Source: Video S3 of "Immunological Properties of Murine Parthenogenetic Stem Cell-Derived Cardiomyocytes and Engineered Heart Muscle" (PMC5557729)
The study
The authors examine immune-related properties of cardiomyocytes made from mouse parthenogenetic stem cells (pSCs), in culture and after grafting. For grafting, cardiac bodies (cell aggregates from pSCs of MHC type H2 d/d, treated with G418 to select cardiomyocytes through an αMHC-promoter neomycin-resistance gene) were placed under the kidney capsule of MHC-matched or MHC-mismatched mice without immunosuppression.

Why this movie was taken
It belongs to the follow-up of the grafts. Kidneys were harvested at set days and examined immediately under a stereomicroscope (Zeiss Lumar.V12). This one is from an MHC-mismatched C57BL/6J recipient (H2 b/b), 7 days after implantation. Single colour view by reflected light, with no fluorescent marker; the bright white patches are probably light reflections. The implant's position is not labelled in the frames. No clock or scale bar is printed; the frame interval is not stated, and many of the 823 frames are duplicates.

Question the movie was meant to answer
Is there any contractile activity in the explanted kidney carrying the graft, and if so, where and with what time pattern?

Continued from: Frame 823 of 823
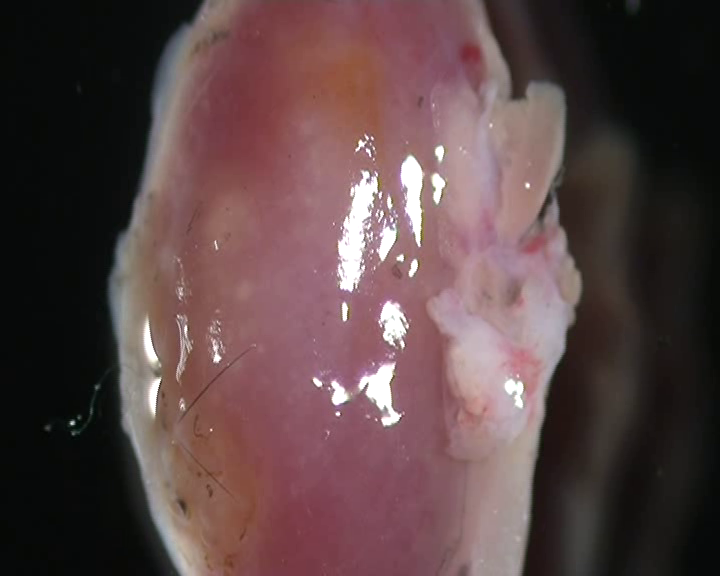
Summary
This explanted kidney contains tissue that contracts briefly and locally at two linked places, then relaxes fully. The likeliest source is the implanted cardiomyocytes: in such cells, spontaneous depolarisation admits calcium, sarcomeres shorten, gap junctions spread the beat, and calcium removal ends it. No marker identifies the cells, and calcium was not measured.

The mid-cortex made eleven full pulls, peaking near frames 57, 123, 209, 267, 361, 423, 515, 597, 645, 709 and 799. Each deformed the surface in the same way and returned to the same contour, in about four to six frames of pull and eight to twelve of release, with no contracture. The lateral margin made 21 smaller twitches of its own, from frame 9 to frame 791. Ten of these left the mid-cortex still, for example near 89, 165, 241, 309 and 395. The slight displacements at frames 773 and 823 are shifts of the whole view.

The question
Contractile activity is present. During mid-cortex pulls, the lateral and lower lateral cortex slides toward the mid-cortex beside the long reflection, so that muscle probably lies there. The hilum moves about a third as far and not toward that point. The solitary marginal twitches move nothing measurable away from the margin, so they come from a second site and are not passive tugging.

Marginal twitches are fairly even, averaging 39 frames apart (34–48). Mid-cortex pulls average 74 frames and vary more (48–94). The mid-cortex usually pulls with every second marginal twitch. Without a known frame interval, neither spacing gives a rate. Renal pelvic contraction is unlikely from its position, not excluded: isolated mouse renal pelvis also contracts rhythmically, about 30 times per minute (PMC9614935).

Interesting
First, the two sites are coupled. Every mid-cortex pull began within about ten frames of a marginal twitch, which chance timing would almost never produce. The margin led by about seven or eight frames in seven beats (57, 209, 361, 515, 597, 645, 799), and the mid-cortex led by about four to ten in four (123, 267, 423, 709). I am confident of the timing, less so of the cause. Slow conduction through a weak bridge of cells could do it, and so could stretch, since separate cardiac spheroids can synchronise mechanically (PMC8313529). Voltage or calcium imaging, cutting between the sites, gap-junction block and connexin 43 staining would separate these.

Second, the short 48-frame gap from 597 to 645 has a likely explanation. It is the only time the mid-cortex followed two marginal twitches in a row, and those twitches were also 48 frames apart, the longest marginal gap. Recovery from refractoriness during the longer pause would allow it. This rests on one event; pacing the margin at different rates would test it.

Third, yellow-orange patches lie in the cortex near one pole and along the lower lateral side. Their colour did not change, but the lower lateral one slid slightly toward the mid-cortex with each mid-cortex pull. They could be graft sites, old bleeding from implantation or uneven perfusion. The MHC-matched day-28 graft in Video S2 appears as a pale raised strip, and nothing so distinct is seen here. Confidence is low. Iron staining and labelling for donor H2-d, troponin, CD3 and CD31 would help.

